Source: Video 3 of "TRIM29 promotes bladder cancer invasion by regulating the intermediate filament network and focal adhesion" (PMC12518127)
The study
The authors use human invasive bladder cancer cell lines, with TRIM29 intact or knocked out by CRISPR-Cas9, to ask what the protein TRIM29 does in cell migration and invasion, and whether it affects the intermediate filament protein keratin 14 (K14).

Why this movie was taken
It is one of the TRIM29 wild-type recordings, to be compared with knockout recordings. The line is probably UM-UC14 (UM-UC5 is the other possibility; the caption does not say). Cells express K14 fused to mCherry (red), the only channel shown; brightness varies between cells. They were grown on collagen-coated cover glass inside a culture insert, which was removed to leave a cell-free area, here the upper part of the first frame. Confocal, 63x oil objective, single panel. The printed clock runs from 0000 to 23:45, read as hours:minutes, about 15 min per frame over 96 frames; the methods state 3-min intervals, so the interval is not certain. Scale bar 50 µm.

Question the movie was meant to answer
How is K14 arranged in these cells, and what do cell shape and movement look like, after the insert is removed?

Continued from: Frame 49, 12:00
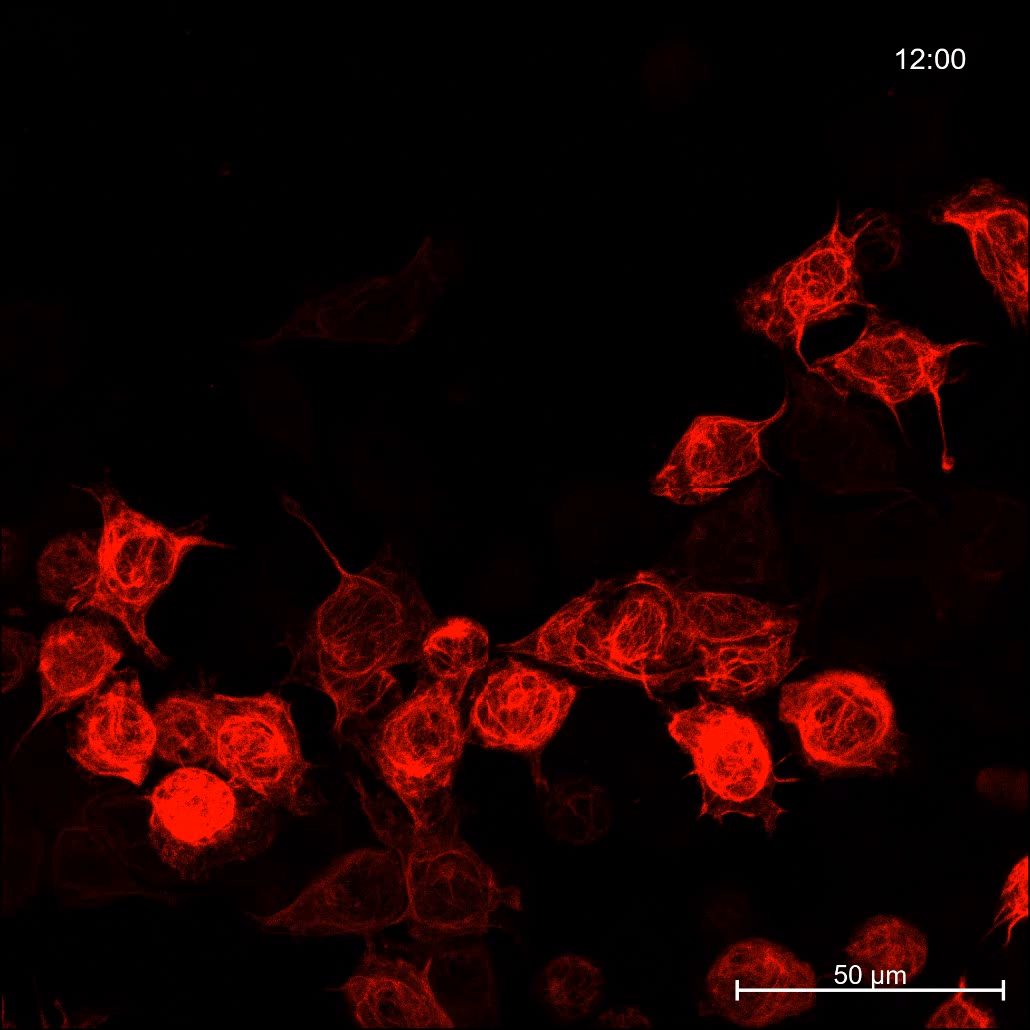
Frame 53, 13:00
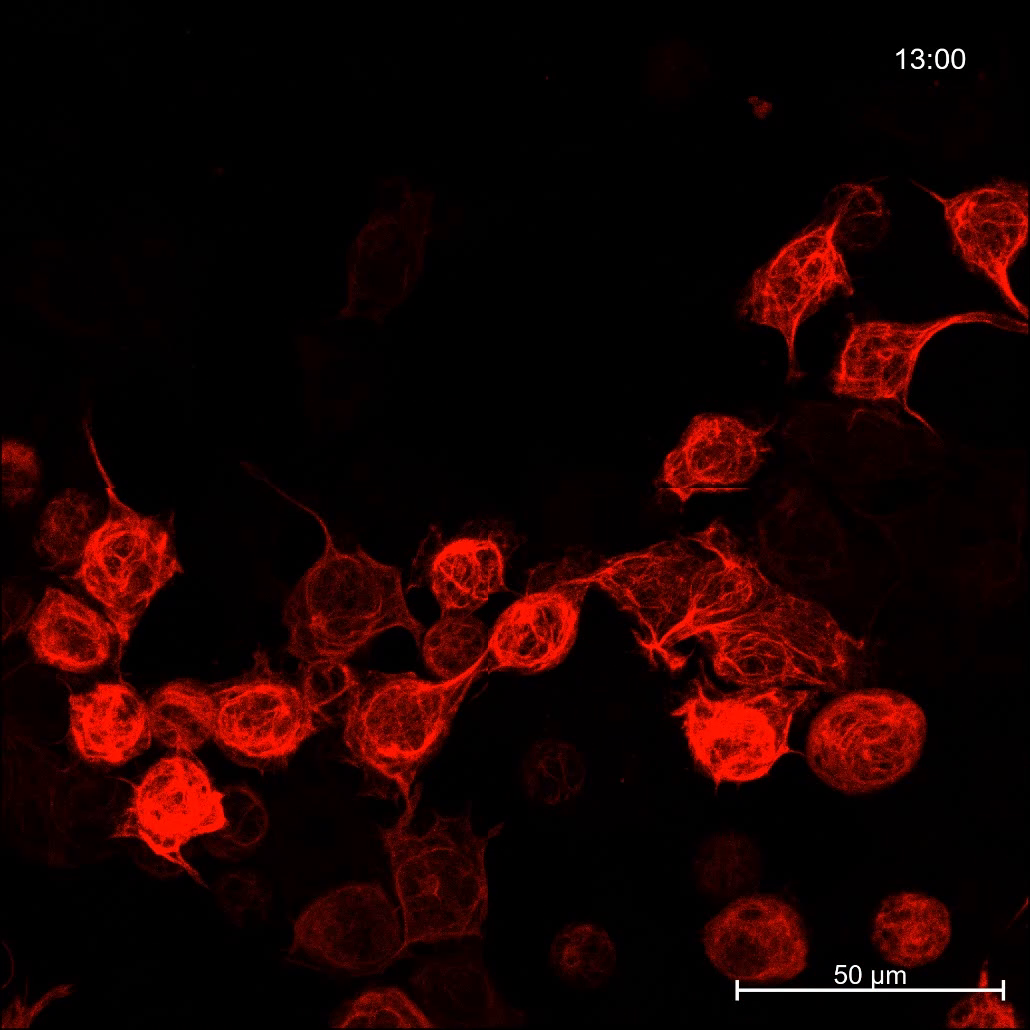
The central margin is being drawn into a linked, stretched group, with K14 bundling along what look like lines of tension. By 12:15, filaments in the overlapping cells gather at a rear focus; through 13:00 it shifts sideways but hardly advances, while the front gains about 9 µm and K14 fans toward the gap. Rear anchorage opposing actin-driven protrusion would explain this. The rounded cell beside it moves about 13 µm forward and elongates between two K14-rich links, one to the cluster and one, thickening from 12:29, to a cell behind. These may be adhesive contacts under load; keratin does not itself show that they transmit force. Next to it, one of the daughters born at 08:29, round until now, moves about 14 µm into the gap and grows a spiky K14 fringe by 13:00, ending a wait of roughly four and a half hours.

At the advancing end, the follower loses its rear tail by 12:45 and sends a K14-filled arm about 20 µm sideways, its body barely moving. It may be repolarizing, or the arm may only be a probing process or side contact.

The formerly circular cell becomes a smooth oval again, its dark nuclear region less distinct. This reopens mitotic entry, judged less likely at 12:00, though it has not divided.

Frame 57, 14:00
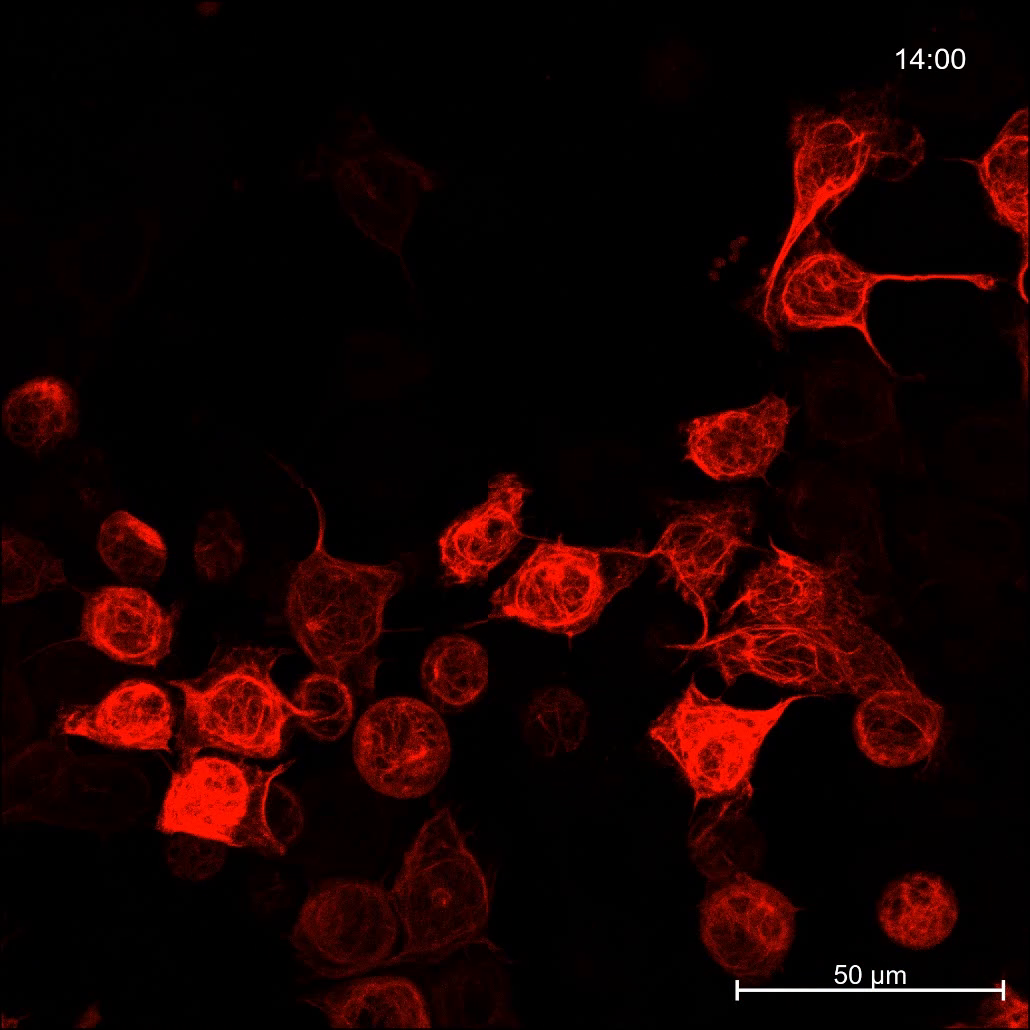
The margin is dividing again while its leaders crawl, so cells keep letting go of old attachments. The forward-spiked front cell goes from spread at 13:15 to round by 13:30, and two smaller cells flank its position by 14:00. Filaments persist in the sphere, but one daughter is much dimmer, through unequal K14 inheritance or a focus difference. The smooth oval cell is a hazier sphere with short, fine filaments at 13:15, then shrinks abruptly around 13:30 to a smaller round profile, as division would produce, but no sister is visible.

In the centre, the K14 link behind the rounded cell is lost between 13:15 and 13:30. That cell advances about 9 µm and spreads; its former partner becomes a sphere by 14:00, possibly entering mitosis. The overlapping cells pull partly apart, each keeping its own network.

At the advancing end, the leader gains about 23 µm, gathering K14 into a long tail. The follower moves forward, away from its sideways arm, which thins to a knob-tipped tether: that arm was not its new front.

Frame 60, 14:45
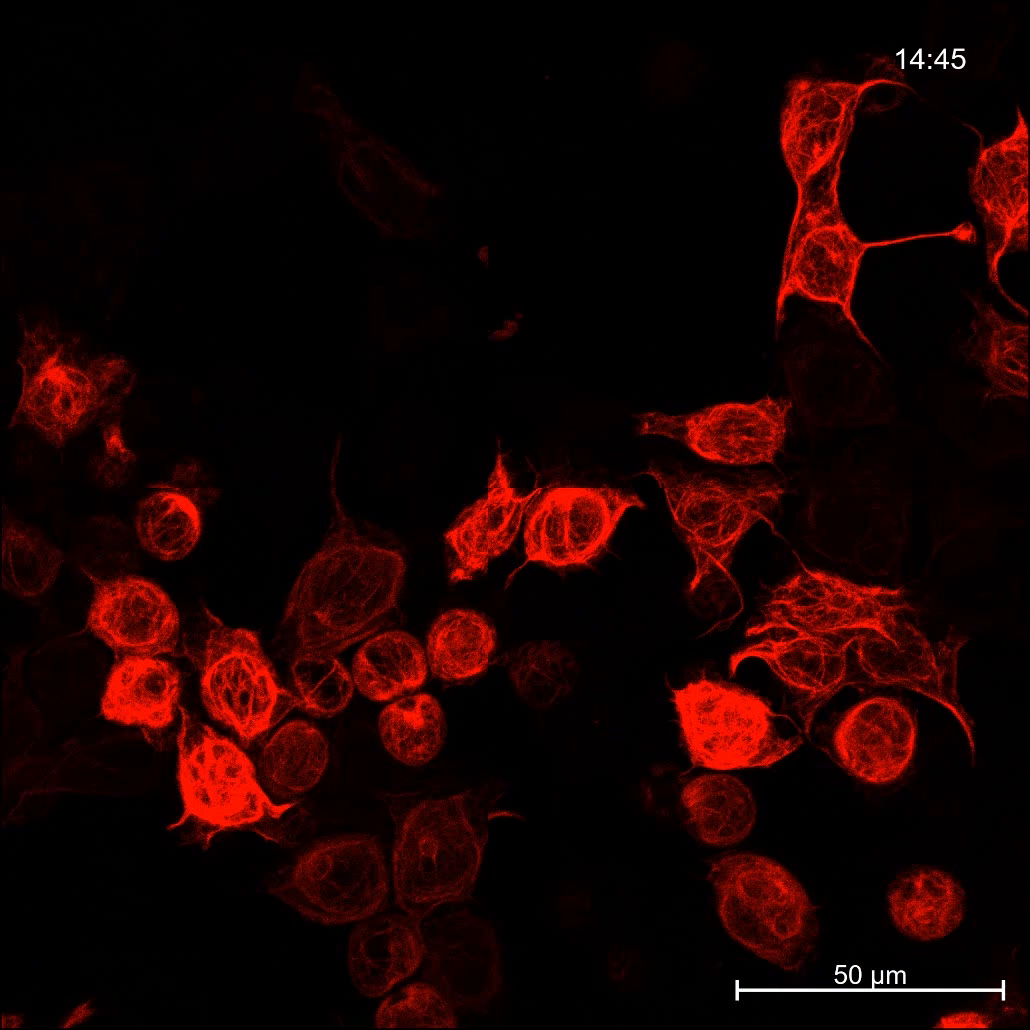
Another division settles behind the margin while cells ahead respread and let go of neighbours. The sphere that had lost its K14 link by 13:30 was mitotic: it becomes two similarly bright daughters by 14:15. Both contain filaments, consistent with nearly equal K14 inheritance. The dim presumed daughter from the 13:30 rounding fades from view at 14:30, and a dim profile reappears beside its sister by 14:45, so a focus difference probably explains its dimness.

A round front cell on the clustered flank spreads abruptly between 14:30 and 14:45, its K14 splaying from a dense focus. It came into view already round, so whether it was a recent daughter is unknown, but it shows how fast a round cell can flatten. The central rounded cell advances about 12 µm, and its link to the neighbour toward the advancing end parts by 14:30. In the overlapping cluster, filaments gather into bands parallel to the front and a curved trailing tail, probably reflecting tension between adhesions.

At the advancing end, the leader slows to roughly 6 µm in 45 minutes. Its tail still runs alongside the follower, whose sideways tether persists; retained rear adhesions may be restraining both.

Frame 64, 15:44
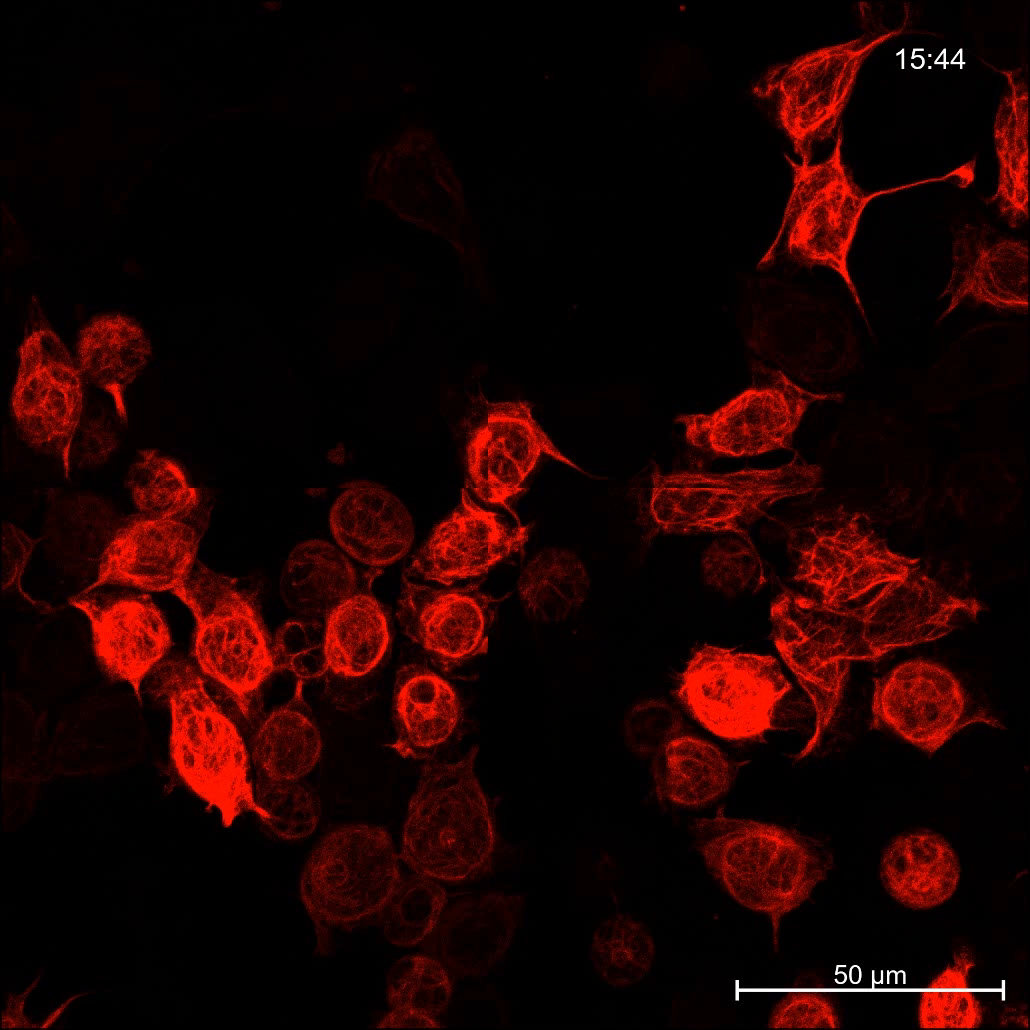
The margin divides once more while the cells around it reorient and slide past one another. A dim, spread cell behind the central front draws in its long process by 14:59, is spherical by 15:14 and is replaced by two smaller round cells by 15:29. Filaments persist throughout, again consistent with a remodelled K14 network being shared out.

The central rounded cell overtakes its neighbour by about 17 µm, trailing a pointed K14 process. In the overlapping cluster, the long curved tail disappears by 15:14 and one cell stretches into a wedge with a rear point, probably as tension shifts to other adhesions. Another neighbour becomes a band along the margin.

At the advancing end, the leader's tail shortens to a narrow link as the follower gains about 9 µm. The sideways tether's knob moves forward too, so it is not a fixed rear anchor; it may slide or hold a moving neighbour. The front cell that splayed at 14:45 stays spread and spiky, so its flattening lasts. A separate tailed oval comes into focus beside it from 14:59, its thick tail already visible earlier; it probably lies partly on top of its neighbours and is only loosely attached.

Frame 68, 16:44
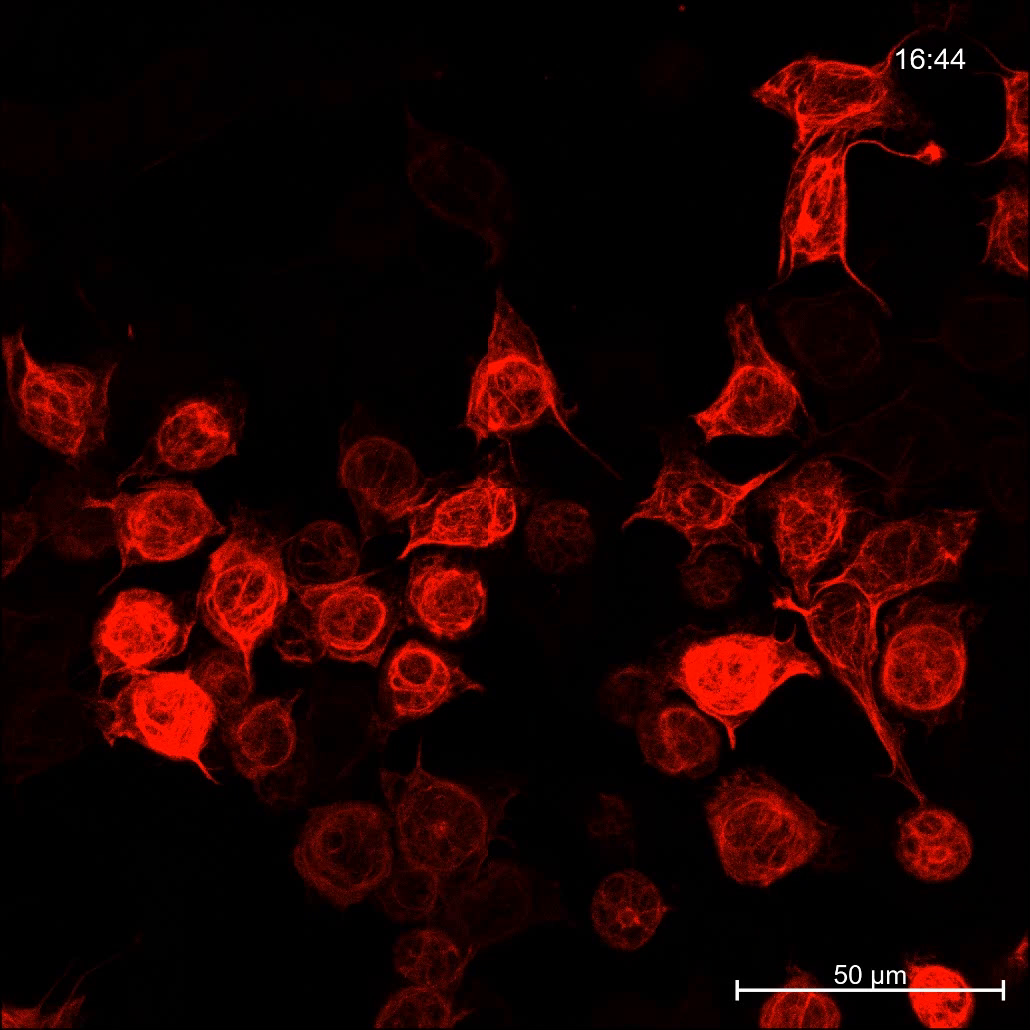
No new division is clear in this hour, and the margin returns to polarized crawling and respreading. The central cell that had overtaken its neighbour advances about 12 µm and draws K14 into a tapered cone toward the gap, clearest at 16:44, while only a faint strand still joins it to that neighbour. The tip of its rear tail stays nearly fixed, so here a trailing adhesion probably does hold.

At the advancing end, the leader broadens sideways with little progress. The follower narrows into a column with K14 bundles along its sides. Its sideways tether bends and the knob shifts about 8 µm toward the follower, so it carries little tension and is probably being retracted.

The overlapping cluster separates into cells with distinct networks; the rearmost becomes a spindle whose K14 tail reaches a round cell behind.

The tailed oval on the clustered flank moves gapward, shrinks by 16:30 and is gone at 16:44, through detachment or leaving focus, as a loosely attached cell might. Its spiky neighbour stays spread throughout.

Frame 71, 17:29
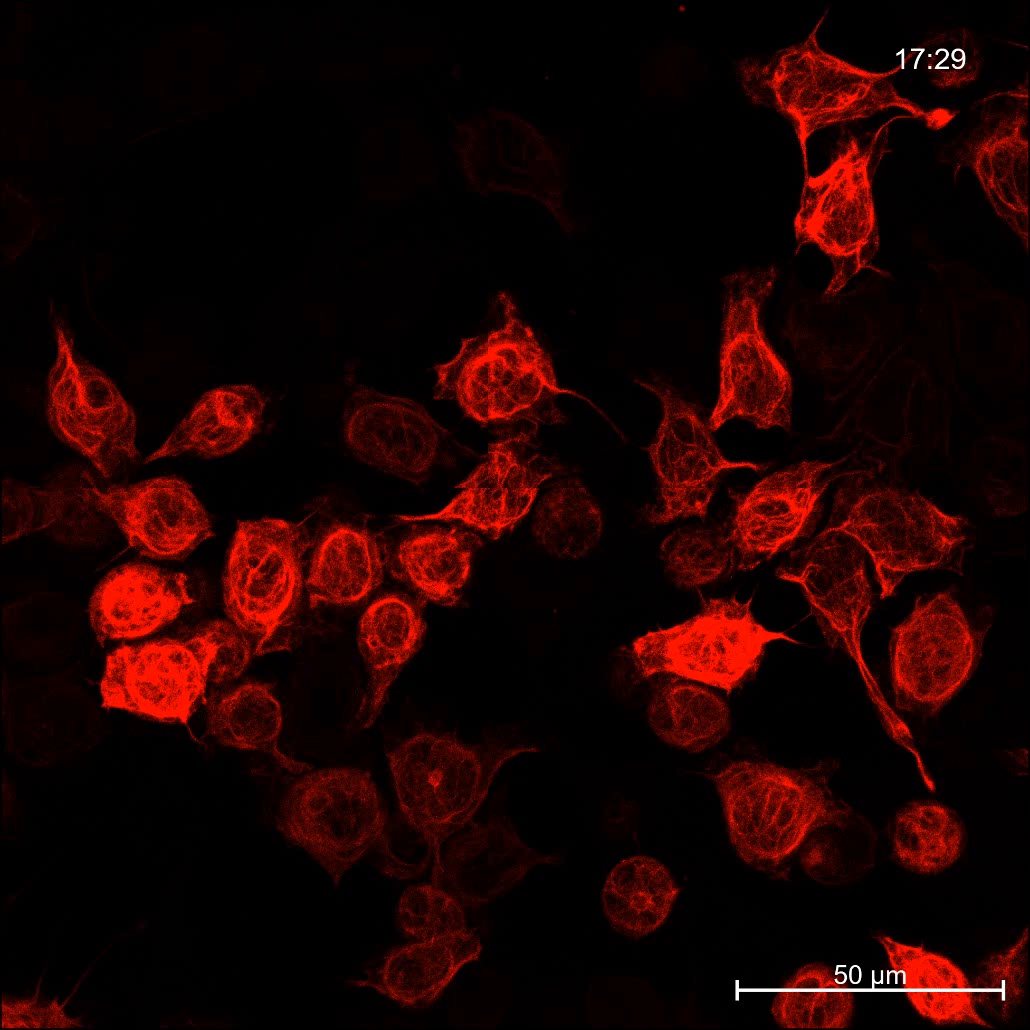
No division is clear in these 45 minutes. The group keeps polarizing toward the gap, and cells advance mainly where their trailing attachments shorten or slide. Behind the centre, a cell swings its K14 process from sideways to rearward by 17:14 as its body moves about 9 µm forward. On the other flank, a star-shaped cell draws its arms in and elongates gapward, gaining about 10 µm. Its front neighbour's narrow K14 neck widens into a column, probably as the protrusion fills with cell body.

The central cell loses its cone and splays short K14 spikes sideways. It gains only about 4 µm, and its tail tip now slides about 6 µm, so that adhesion is not permanently fixed.

At the advancing end, the follower pulls in its rear tails and compacts, while the broad contact with the leader opens to thin strands. Neither advances much, so rear release alone does not restore speed. The leader now extends a K14 process to the tether's knob, which suggests renewed contact, though they may only overlap.

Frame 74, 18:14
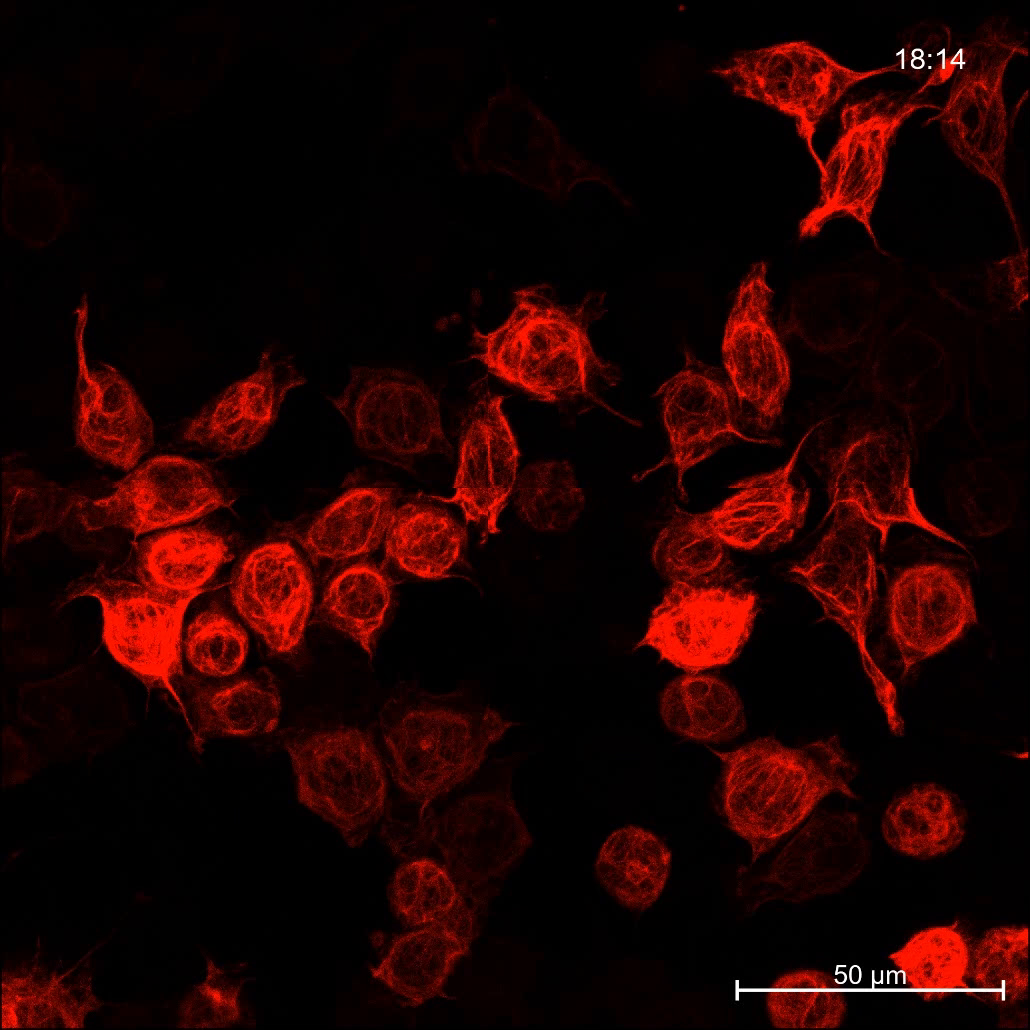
The group is still crawling toward the gap, and cells behind the front gain ground as rear attachments shorten; no division is clear. One second-row cell pulls in about 12 µm of its K14 tail as its body moves roughly 8 µm. The central cell's neighbour swings into a gapward spindle by 17:59, then retracts most of its sideways process by 18:14, so reorientation precedes release. A long-tailed cell on the other flank retracts a similar length yet barely moves; its neighbour advances about 11 µm with K14 bundled into a thick rear corner, probably where adhesions resist.

At the advancing end, the follower stretches and gains about 10 µm from a dense K14 rear foot, while the leader shifts sideways. The follower's earlier rear release may therefore have helped, with a delay, which softens my 17:29 reading.

The K14-rich cell behind that flank withdraws its arms into a bristly oval; contraction or early mitotic rounding would fit.

